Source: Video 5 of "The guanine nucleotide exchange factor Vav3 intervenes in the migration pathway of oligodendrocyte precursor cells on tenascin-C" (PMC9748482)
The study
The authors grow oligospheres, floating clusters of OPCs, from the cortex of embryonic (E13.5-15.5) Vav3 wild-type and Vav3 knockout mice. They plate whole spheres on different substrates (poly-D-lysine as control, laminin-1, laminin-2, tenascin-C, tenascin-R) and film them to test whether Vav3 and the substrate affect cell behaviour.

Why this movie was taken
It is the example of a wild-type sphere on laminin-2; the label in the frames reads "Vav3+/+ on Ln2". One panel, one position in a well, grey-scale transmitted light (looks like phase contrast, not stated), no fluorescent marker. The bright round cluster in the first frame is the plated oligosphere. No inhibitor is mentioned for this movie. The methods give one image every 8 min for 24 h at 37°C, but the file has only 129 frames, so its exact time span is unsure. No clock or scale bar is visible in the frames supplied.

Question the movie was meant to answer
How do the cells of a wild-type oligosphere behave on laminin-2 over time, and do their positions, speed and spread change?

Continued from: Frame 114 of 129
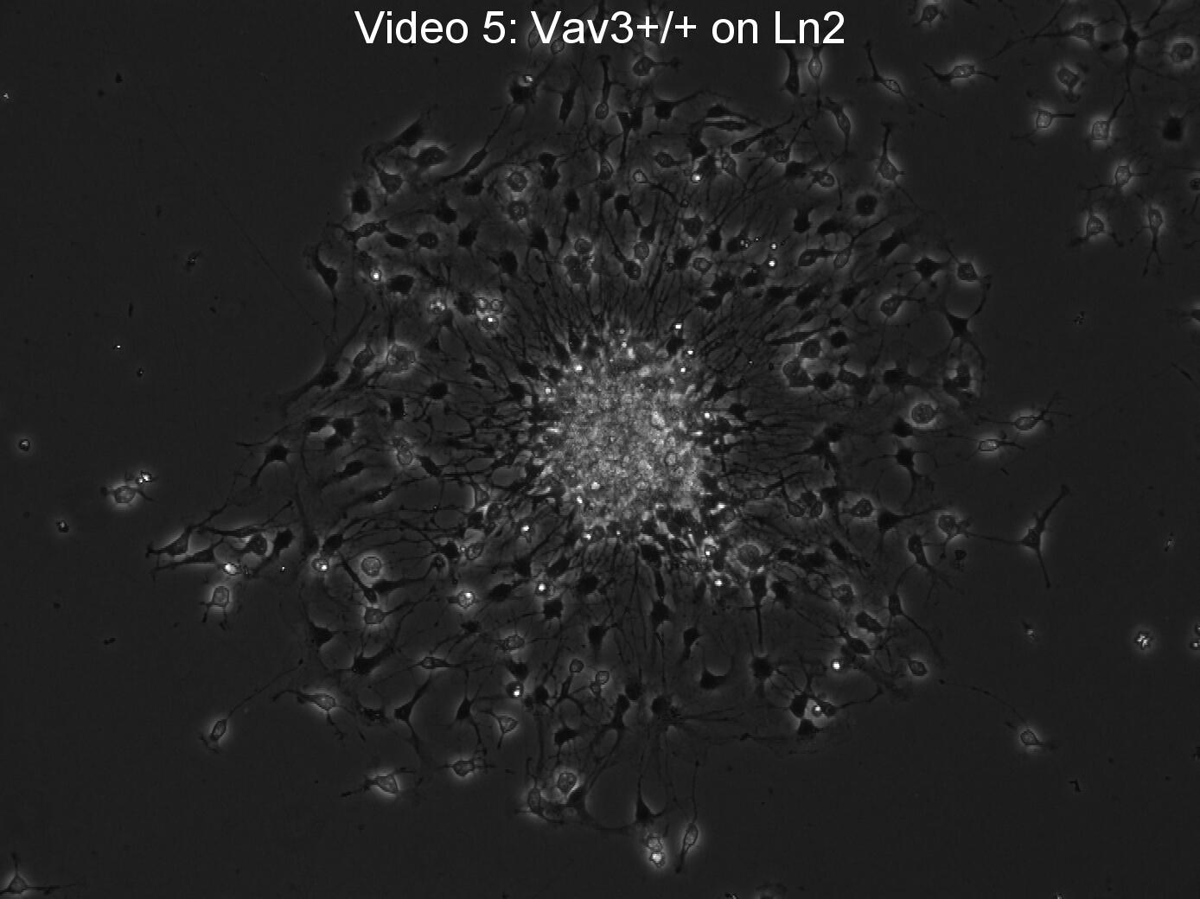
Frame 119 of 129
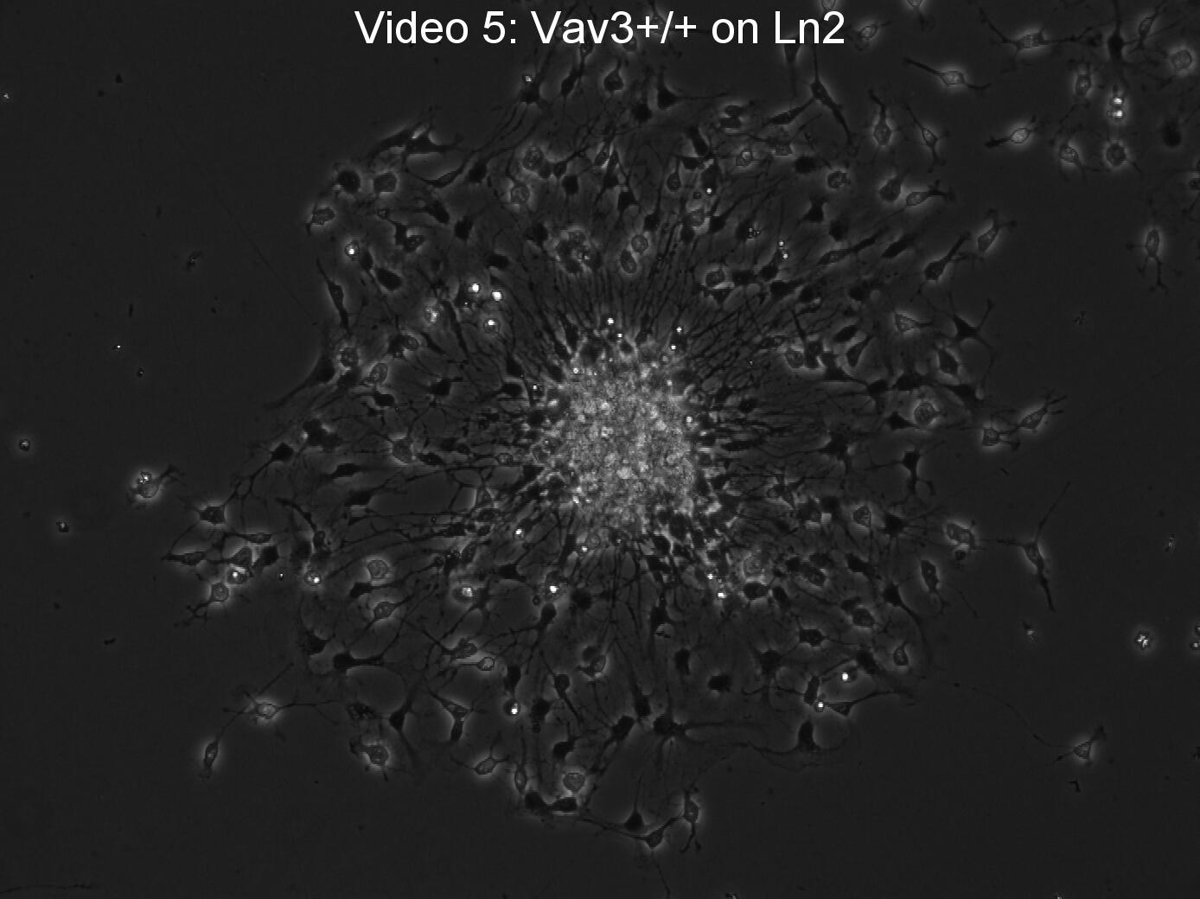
Division and death continue among the precursors as the sparse edge spreads. The two bodies from the flank corona cell became compact and very bright, drifted outward together and persisted without flattening, which favours death; the third bright body near them belongs to the neighbour that already held one. Among the corner cells, one rounded up, stayed bright, then resolved into a pair of bright bodies, so a cell probably derived from the neighbouring sphere is likely dividing. The farthest outlier below did divide: its two bodies separated and lost their brightness, one spreading into a dark, branched cell while the other moved off.

On the lower flank, one outlier moved farther out in a fairly sustained run, its long, thin trailing process still reaching back toward the corona. Opposite it, another cell advanced toward a leading outlier. Emigrants and corner cells have narrowed the gap between the two populations, without clear contact, while the core keeps about the same width.

The flank outlier turned back onto its debris, which again barely moved. Repeated contact is clear, but engulfment remains unsupported.

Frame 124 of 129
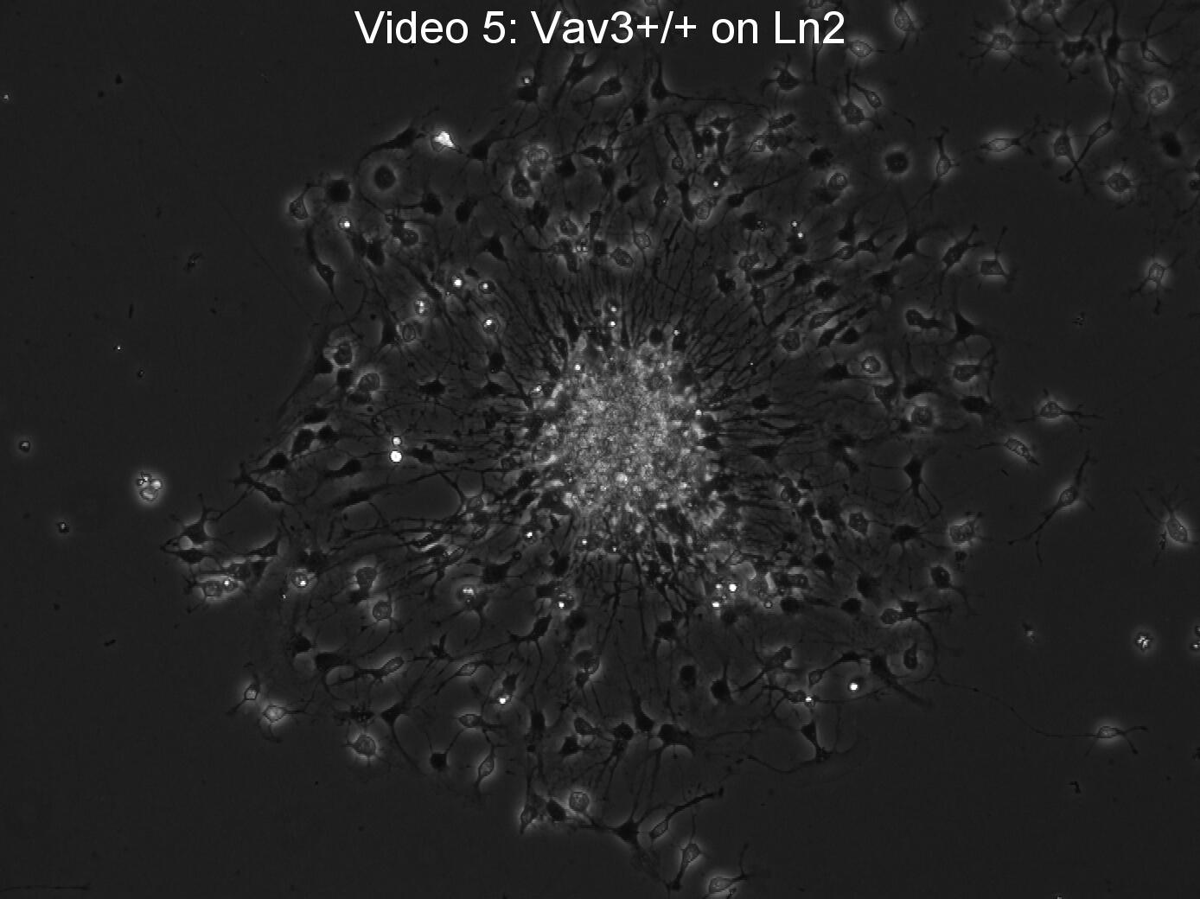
Single precursors still move on their own schedules, some outward and some back, while the core keeps about the same width. On one flank, a cell's body moved up along the process it had extended earlier, leaving branches behind it, so that probe became a true step. Two cells left the lower rim together, whereas a leading outlier on the lower flank drew back beside its neighbour. Corona and corner cells are now so close that the origin of those between them is uncertain.

The corner pair flattened into two process-bearing cells, so that cell divided. In the flank corona, another cell rounded up, then abruptly became two very bright bodies of unequal size; a fragmenting cell or a tilted division could look this way. An upper-rim cell brightened suddenly but stays irregular and undecided.

The outlier on its debris withdrew its processes, rounded into a bright sphere beside the bright bodies, and has just resolved into two rounded halves, so it is probably dividing. The debris has not moved, so contact with it remains clear but uptake does not.

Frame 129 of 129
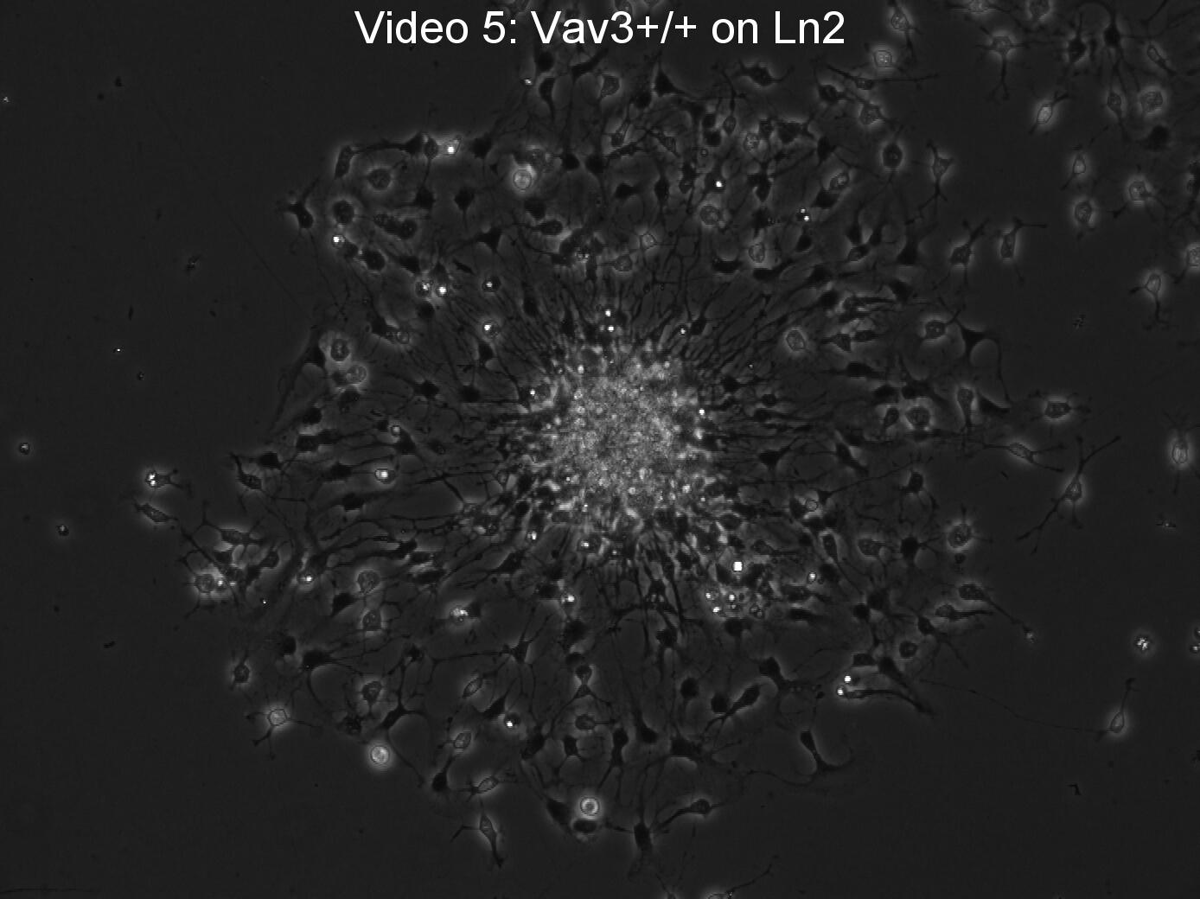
The wild-type sphere ends the movie still shedding and renewing precursors at a nearly stationary front. The outlier that rounded up beside its debris completed its division: two daughters re-extended processes and separated, one moving off, the other settling on the bright bodies. Those bodies then shifted by about half a cell width for the first time, so this daughter may be pulling or carrying them; engulfment is possible but unproven. Below the sphere, the pair of outliers moved to the field's edge, while the lower-flank outlier with the long trailing process mostly turned in place.

The unequal pair in the flank corona moved apart but stayed smooth and very bright for several frames, then dimmed to pale remnants each holding a condensed bright body. Dividing cells here flatten within a frame or two, so death is likelier. The upper-rim cell shrank to a small bright body, favouring death. Another bright sphere beside the core stays unsplit. Three corona cells have just rounded up, perhaps for mitosis, but the movie ends first.

Overall, Vav3-bearing precursors spread quickly on laminin-2, then the collective front slowed while individuals kept stepping, pausing and reversing. The core lost its sharp rim but not much width. Whether Vav3 sets this pattern needs the knockout comparison.

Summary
An oligosphere disperses when its precursors grip a substrate strongly enough to leave their neighbours. On laminin-2, integrin and dystroglycan binding probably supports this, with Vav3 activating Rho-family GTPases that drive actin protrusion. At frame 1 the sphere had already attached and spread a narrow fringe. By frame 57, radial, bipolar cells formed a broad corona reaching about twice as far from the centre. The front moved fastest to frame 17, slowed to about half that pace by frame 57, crept on steadily to about frame 100, and then hardly advanced: reach rose by roughly a quarter between frames 57 and 91 and a tenth between frames 91 and 129. The file probably skips about two of every seven recorded images, as a companion file does, so 129 frames would span the full 24 h (about 11 min per frame on average; frame 57 near 10.5 h, frame 91 near 17 h). Individuals extended a process, moved the body after it, paused, and sometimes reversed. The core lost its sharp rim and became modestly broader early, probably flattening while losing cells. Divisions and deaths occurred alongside migration, so emigration was not the only process changing cell number. Cells from a probable neighbouring sphere approached late.

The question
Wild-type precursors leave the sphere in all directions and spread widely on laminin-2. Their positions change from a tight fringe (frame 1) to a broad corona (frames 57 and 91), then a looser population with scattered outliers (frames 109 and 129). The front is fastest between frames 1 and 17, although single cells still make quick steps late. Outward bias weakens beyond the front, where cells turn and retreat. In the paper's other wild-type examples, a sphere on laminin-1 also spread into a broad corona, whereas spheres on tenascin-C and tenascin-R stayed compact and released few cells; this fits a substrate effect, but each is a single example. The movie answers the question partly: spread and slowing are clear, but speed is uncalibrated, cells leave the field, and newcomers blur the last frames. It cannot show what Vav3 contributes without the knockout.

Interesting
Outliers move in two phases, process first and body later, and some retreat along their trailing process (frames 57-91). The trailing process may preserve a return route or pull the cell back. I am confident of the movement, not the mechanism. Actin and myosin reporters, with laser cutting of the process, would test tension.

Turnover accompanies dispersal, and its two outcomes look different. Dividing cells round into a bright sphere, show a pair for about a frame, and at once become two flattened cells (frames 59-61, 84-86, 105-107, 111-114, 113-116 and 118-121). Other cells stay smooth and very bright for several frames, then become pale remnants with condensed bright bodies (frames 47-57, 82-91 and 124-129), which probably means death, including at the leading edge. Some of the slowing could reflect cells leaving the migratory state to divide. A nuclear reporter, a caspase probe and a division blocker would separate these effects.

One outlier repeatedly touches the same debris without moving it, then divides beside it (frames 122-126), and one daughter ends over the bright bodies as they shift for the first time (frames 126-129). It may be pulling, carrying or engulfing them; I am sure of the contact and the division only. pH-sensitive labelled debris and confocal sections, with markers to exclude microglia, would test uptake.

